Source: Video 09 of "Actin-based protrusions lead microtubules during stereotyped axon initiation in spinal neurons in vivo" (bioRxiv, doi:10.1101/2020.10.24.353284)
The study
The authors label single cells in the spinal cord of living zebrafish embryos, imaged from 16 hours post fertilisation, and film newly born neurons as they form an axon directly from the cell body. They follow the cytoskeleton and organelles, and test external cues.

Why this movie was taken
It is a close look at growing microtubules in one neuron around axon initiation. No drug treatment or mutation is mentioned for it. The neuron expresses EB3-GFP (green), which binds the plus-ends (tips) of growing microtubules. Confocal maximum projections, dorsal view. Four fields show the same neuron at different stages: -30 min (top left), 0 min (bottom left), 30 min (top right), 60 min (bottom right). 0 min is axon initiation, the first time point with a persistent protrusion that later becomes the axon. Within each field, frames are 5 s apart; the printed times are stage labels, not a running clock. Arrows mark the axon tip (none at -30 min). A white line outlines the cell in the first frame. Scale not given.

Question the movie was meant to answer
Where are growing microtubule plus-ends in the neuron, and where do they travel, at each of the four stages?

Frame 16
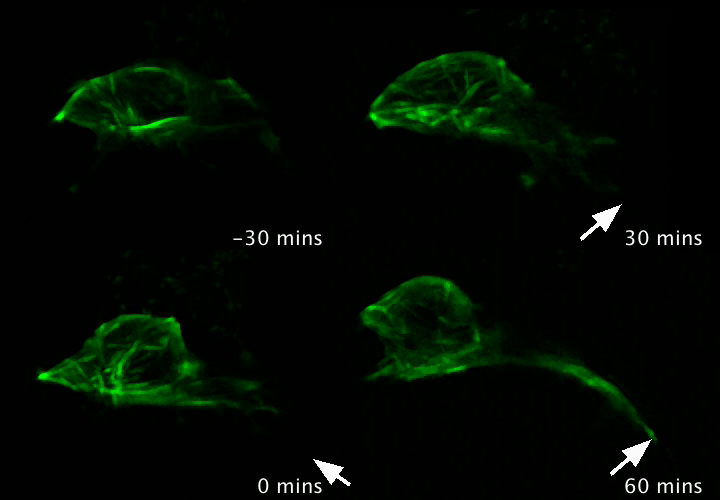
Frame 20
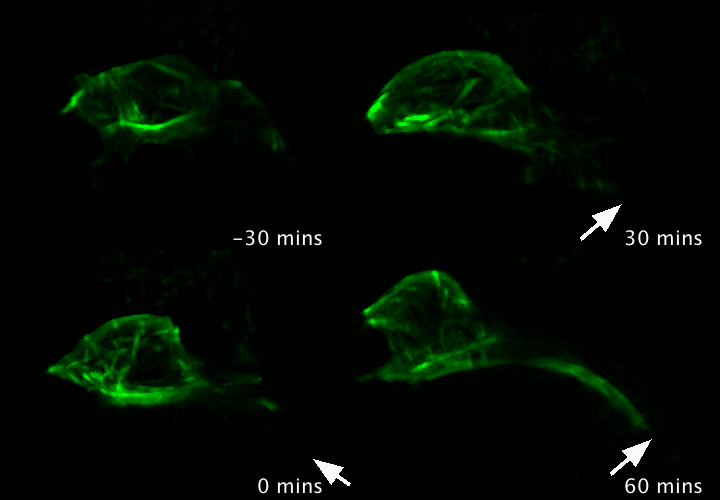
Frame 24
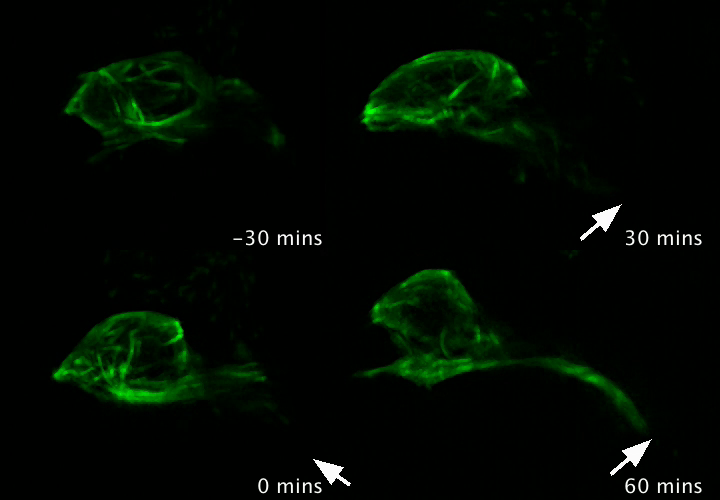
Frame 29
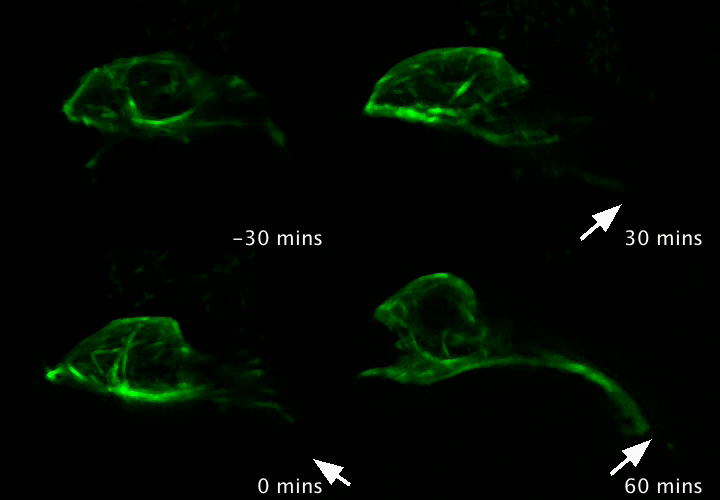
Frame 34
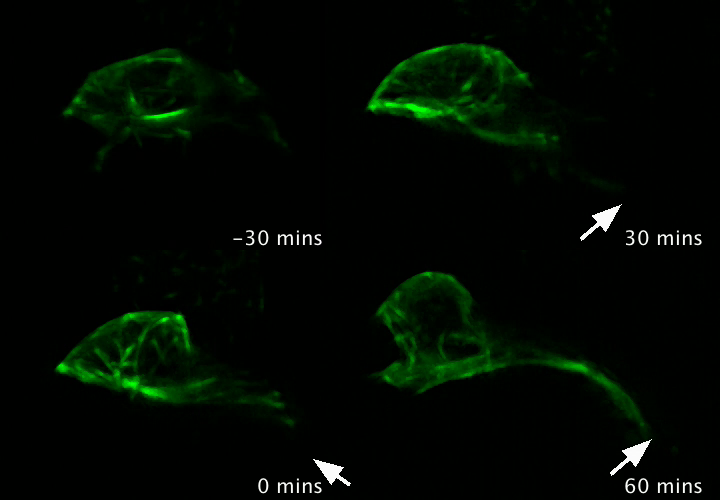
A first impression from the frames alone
A basal EB3 bundle runs through under the soma from an opposite-side point into the axon, while the cell body narrows above it. Seen: EB3 strands at the base gradually form a line running from a short point on the non-axonal side, under the cell body, into the axon. The soma narrows above this line, and by the last frames a dark gap separates much of the soma from the bundle. The basal point lengthens, then draws back. Inference: the axon's microtubules may belong to a basal track shared with a transient opposite process, with the soma perched on it, rather than radiating from one perinuclear centre. The narrowing could also be the soma or nucleus lifting off the base. Alternatives are cell rotation, a focus change, or overlap in the projection.

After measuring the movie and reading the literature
Microtubule strip runs beside a reshaping young neuron
In one newborn fish neuron (1 of 1 filmed this way), a strip of growing microtubules runs along one flank of the cell body towards the young axon while the body pulls in beside it and a short point on the side away from the axon lengthens, then shrinks; the strip is already drawn in the paper and the amount of shape change is ordinary for this cell.

This is one neuron, one field of four, one event. Depth, membrane and nucleus cannot be tested in it, and microtubule polarity under the soma came out unresolved. Within those limits the question is whether the axon's microtubules belong to a strip that passes alongside the soma to an opposite process.

The visible changes are real. Over about 140 s the left edge of the soma pulls in by some 29 px beside the strip while the axon shifts only a few pixels. The short point on the side away from the axon grows, mostly because the soma uncovers it and by about 10 px of its own, then draws back. Three parts of the first account need correction. The strip does not form during the clip; it is there at the start. The late dark gap is an oval hole with strands on both sides. And the word 'basal' is probably wrong: the paper draws dorsal views with apical left and basal right, and the same cell in transverse view has an EB3 strip on its lower side at 60 min. So the point is probably apical and the strip caudal and ventral.

Is the reshaping special? No. The cell outline changes as much or more in the three earlier fields, and the soma top rises in all four, which leaves room for some shared drift. Single cells elsewhere in the paper also show a soma narrowing off a waist above its axon and an apical-side process during axon growth, though at minutes per frame and without EB3.

Is it one shared track? The authors' track map of what appears to be this series, labelled 1h15, draws lines from the left point along the flank to the axon, with F-actin on the strip. They do not discuss it. One bright spot runs outward into the point at about 8 px per frame (f25-28), away from the axon. That speaks against a single track directed into the axon, but it is one event. Along the strip under the soma no sustained comet was linked, and a control shows that the tracker would have found most bright ones but few dim ones. The strip is also dim at the neck, so continuity into the axon is likely, not proven.

I judge ordinary soma reshaping in projection the likeliest account (70%), rotation or overlap alone 20%, a shared track 8%. The cause of the reshaping is untested. EB3 cells in the supplements and the published version neither repeat nor refute it. Single z-planes with membrane and nucleus, at 1 s intervals, would decide it.

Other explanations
1. Rotation, focal change or overlap in the maximum projection, with strip and axon at different depths (about 20%). For: projection only, neck dim, shared upward shift in 4 of 4 fields. Against: strip brightness holds and the outer contour changes. Not separable from rolling in the preferred reading.
2. One microtubule track shared by axon and opposite process (about 8%). For: the authors' track map draws near-horizontal lines from the left point along the flank to the axon. Against: these are many short tracks overlaid, and many fill the soma; the one clear bright spot in the point moves outward, away from the axon (x 397, 383, 377, 372 in f25-28, about 8 px per frame), 1 event; no sustained comet was linked along the strip under the soma (0 tracks), where the same tracker recovers 92 of 100 injected comets at 60 grey levels but only 33 of 100 at 30.
3. Stress or photodamage retraction (about 2%). Against: signal falls only 8%, EB3 stays active, axon kept.

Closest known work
Nearest: PMC9638849 (opened), the published version of this study. Same: few plus-ends in the nascent axon, MTOCs opposite it, later EB3 in the growth cone. Left as new: only a description, in 1 cell, of the soma edge pulling in beside the flank strip within about two minutes and of the short opposite point. Its movies and Appendix were not viewed.
PMC5397401 (opened): EB3-GFP in zebrafish Rohon-Beard axons, 94-96% of comets anterograde; cites mixed polarity at early axon formation in Drosophila. Differs in studying axon arbors, not the soma.
PMC13538037 (opened): soma actin waves with neurite retraction and selective extension in cortical neurons; transient non-axonal neurites are the same, species and lack of a flank strip differ.
PMC9635824 (abstract only) and PMC4805541 (abstract only): retrograde microtubule flow, and actin-microtubule waves, around axon formation; related, not tested here.

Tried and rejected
- Comet direction by cross-correlation along the strip: no usable direction under soma, neck or axon; only the left point has a small outward bias (0.292 at -3 px against 0.165 at +1 px).
- Automated linking of kymograph peaks: counts no higher than 200 frame-shuffled nulls in any segment. Positive control added: leftward comets of 7 px per frame over 6 frames, injected under the soma, recovered 33, 92, 99 and 100 of 100 at 30, 60, 100 and 150 grey levels (1 of 100 with none). So bright sustained comets there are unlikely, at least of that kind; dim or brief ones are not excluded.
- A second left-point spot (f29-34, x 403 to 387) is slow and does not read as a clear comet.
- Neck width failed because the soma is dim and the hillock hazy; replaced by the left notch, so 'narrowing' rests on one side only.
- Two scripts stopped part way.
- Reshaping as special to 60 min: rejected by the three other fields.

